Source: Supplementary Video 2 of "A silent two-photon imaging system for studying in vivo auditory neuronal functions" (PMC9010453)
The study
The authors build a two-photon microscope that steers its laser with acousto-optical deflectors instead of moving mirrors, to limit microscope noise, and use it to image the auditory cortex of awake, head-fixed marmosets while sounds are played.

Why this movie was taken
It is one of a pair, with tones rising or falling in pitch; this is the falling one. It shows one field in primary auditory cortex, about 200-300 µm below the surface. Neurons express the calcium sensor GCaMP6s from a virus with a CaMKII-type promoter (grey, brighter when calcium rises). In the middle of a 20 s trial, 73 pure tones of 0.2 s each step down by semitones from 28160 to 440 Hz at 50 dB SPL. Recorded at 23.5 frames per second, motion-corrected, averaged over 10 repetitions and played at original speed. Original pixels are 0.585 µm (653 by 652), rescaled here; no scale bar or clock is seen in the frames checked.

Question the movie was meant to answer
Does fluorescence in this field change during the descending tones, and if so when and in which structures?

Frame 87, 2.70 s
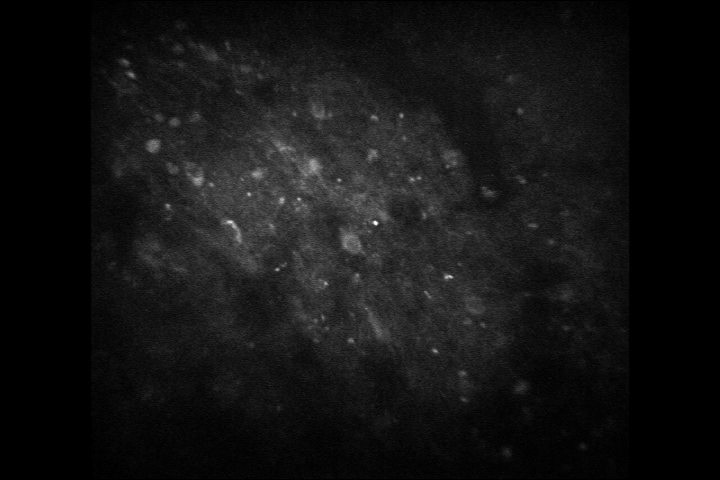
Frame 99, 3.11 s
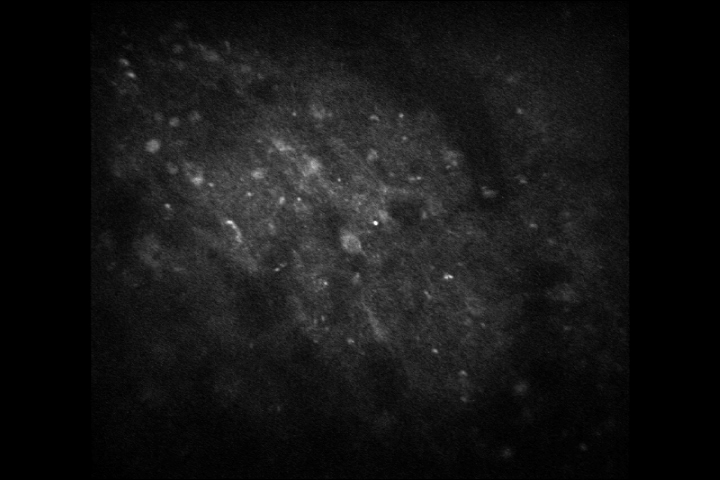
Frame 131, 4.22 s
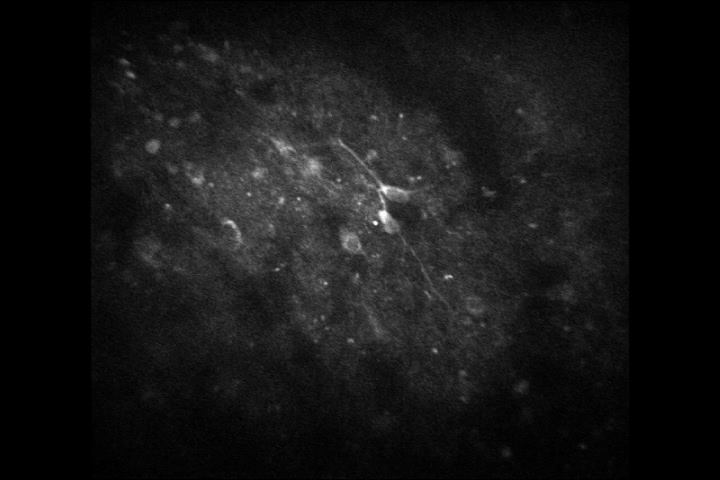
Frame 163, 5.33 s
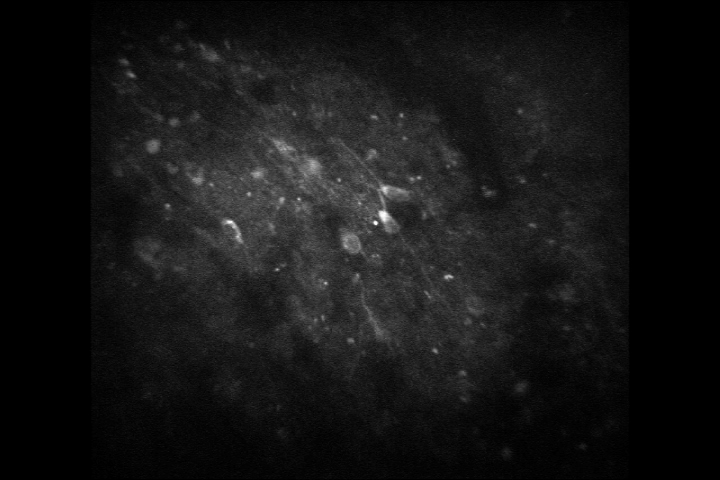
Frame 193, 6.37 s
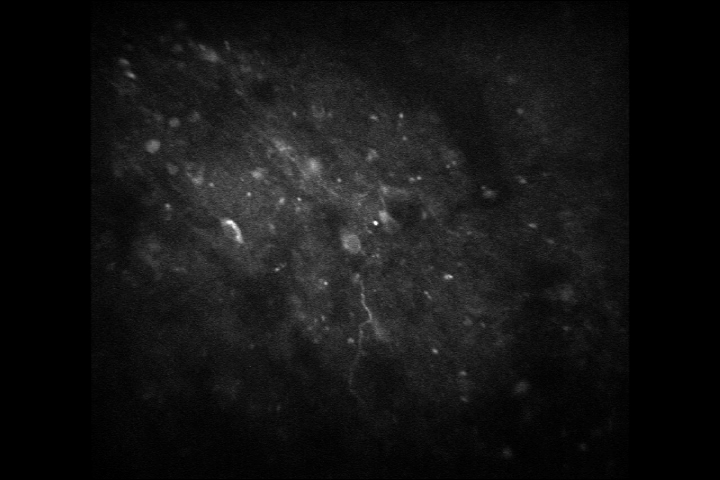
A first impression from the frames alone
Close neighbours respond about 1.5 octaves apart, while a body across the dark band shares the pair's timing. Seen: the pair surges from about 3.95 s and peaks at 4.5-4.6 s. The ring-shaped neuron, roughly 30 µm away by the stated pixel size, rises only to about 30% early and peaks at about 39% at 8.0-8.2 s. A soma-sized area across the dark curved band, roughly 100 µm from the pair, peaks with the pair at about 70%. Known: steps of a semitone per 0.2 s make this 3.5 s separation about 17-18 semitones, if response lags are similar, and the start time of the tones does not affect it. Inference: preferred frequency is locally mixed rather than smoothly mapped at this scale, and nearness predicts tuning poorly here. The rising movie reversing the order, as the notes report, argues against adaptation alone.

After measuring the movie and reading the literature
Two neurons' peak tone differs from their surroundings
In one field of awake marmoset auditory cortex, two touching neurons brighten most to tones near 17.5 kHz while one ring-shaped neuron 31-50 micrometres away brightens most near 6.4 kHz, in both falling and rising sequences, but that neuron's trace is nearly a scaled copy of the tissue around it, so its own tuning is not established.

First, what fails or cannot be tested. Random single tones at several levels do not exist for this field, so 'best frequency' is inferred from ordered tones at one level. And the ring-shaped neuron does not separate cleanly from its surroundings: its trace is almost a scaled copy of nearby neuropil (R2 0.97-0.99) and of neuropil further off (0.95), and what remains after regression is 4-5% of baseline and no longer mirrors between movies.

What is seen: in 2 of 2 movies of one field, 1 ring-shaped neuron peaks at a different tone from 2 of 2 neighbouring pair cells. Falling: pair 4.5-4.6 s, ring 8.06 s. Rising: ring 12.2 s, pair 15.6-15.8 s. Because the sequences mirror each other, averaging removes response lag and gives about 17.5 kHz for the pair and 6.4 kHz for the ring, 1.5 octaves apart. The reversal excludes adaptation or drift as the main cause: the ring's traces agree by frequency (r 0.84), not by time (-0.86).

Does the ring neuron itself prefer 6.4 kHz? Probably, at 0.6. Its slope on neuropil is 2.1-2.9, more than additive haze would give, and the brightening is ring-shaped. But a field-wide signal of the same shape leaves this open. The firmer statement is about the pair: they depart from distant neuropil (R2 0.45-0.84) towards high tones.

Three parts of the first reading change. Only the lower pair cell is about 30 um away; the upper is 50 um. The 'body' across the dark band is a ragged patch with both peaks, not a clear soma, so it says nothing about a distant neuron. And 'nearness predicts tuning poorly' rests on little: of 3 reliable pairs within 50 um, 2 differ by an octave or more, both involving the ring neuron, and the third is identical. No distance relation appears among 9 usable cells, but several share the neuropil band, and at full subtraction only 4 cells remain.

The paper's Fig. 3d-e already plots these cells, apparently ROIs 1, 2 and 12, with the same timing; its text stresses a shared range. Its Fig. 4d, with random tones in another experiment, looks mostly orderly with a few outliers. The nearest opened study, PMC7269667, reports such outliers in ferret and mouse with large samples. What remains new is one marmoset example. Cause, circuit and generality are untested.

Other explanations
(1) Ring signal inherited from neuropil. For: R2 0.95-0.99, same 8 and 12 s peaks nearby. Against: slope above 2, ring-shaped difference image, larger dF/F than distant neuropil (0.30 against 0.19 falling at 8.06 s; 0.53 against 0.35 rising at 12.15 s). Likelihood 0.35. (2) Adaptation or elapsed time: would keep temporal order, which reverses. 0.03. (3) Motion, focus or bleaching: the ring baseline falls by 0.1-0.3 and a bright body that shows no tone response also partly follows neuropil in the falling movie (R2 0.80-0.85; 0.26-0.35 rising), so shared drift inflates the fits. It would not mirror with tone order. 0.03 for the peaks. (4) Multi-peaked cells whose dominant peak depends on level: compatible with the best reading, not excluded. 0.3. (5) Patch across the dark band is processes or out-of-focus tissue, not a soma. 0.75.

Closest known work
Nearest opened: PMC7269667 (passages). Ferret and mouse layer 2/3: most cells in a field share a best frequency, with outliers; one 300 um ferret field spans 2.2-19.9 kHz and 9% of cells are over an octave from the mean. Same kind of outlier; differs in species, random tones and thousands of cells. Left as new: one marmoset example only. It cites Zeng et al. 2019 as finding less local variability in marmoset than rat A1, and Kadia and Wang 2003 for multi-peaked marmoset neurons; neither was opened (Zeng was not in the search results). PMC9010453 (source, opened): same cells plotted. PMC9042927 (opened, passages): same group, same mirrored semitone sequence and lag cancellation, wide-field maps. PMC8645005 (opened, passages): marmoset A1 two-photon, tone cells of differing best frequency within one area, focus on calls. PMC5614559 and PMC3949116: abstracts only; mixed thalamic axons and heterogeneous nearby tuning in mouse.

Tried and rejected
Nearness test, from the paper's 15 somas placed by hand. Signal correlation against distance: rho 0.10 (p 0.31) at factor 0.4, 0.12 (p 0.22) at 1.0. Simulated smooth maps on the same positions are detected 75% (3 octaves/mm) and 96% (6 octaves/mm) of the time, so it had power under idealised noise, but not all 15 real cells are tuned. With cells whose two orders agree, 9 of 15 remain at factor 0.4 and best-frequency difference is unrelated to distance (rho -0.13, p 0.47; simulated power 0.57-0.81). Among those, 3 pairs are within 50 um: 2 of 3 differ by 12 semitones or more, and both contain the ring neuron; the third, the pair itself, is identical. At 50 um or more 14 of 33 pairs differ that much. At full subtraction only 4 of 15 cells remain and simulated power falls to 0.17-0.29 at 3-6 octaves/mm, so no conclusion. Five of the 9 (c2, c7, ring, c13, c14) share 6.4-6.6 kHz, the neuropil band, and may be haze. Low-response cells gave implausible lags and carry no claim. My earlier argument that surviving 1.5x subtraction clears the ring of neuropil was too strong: with a slope above 2, survival was guaranteed.

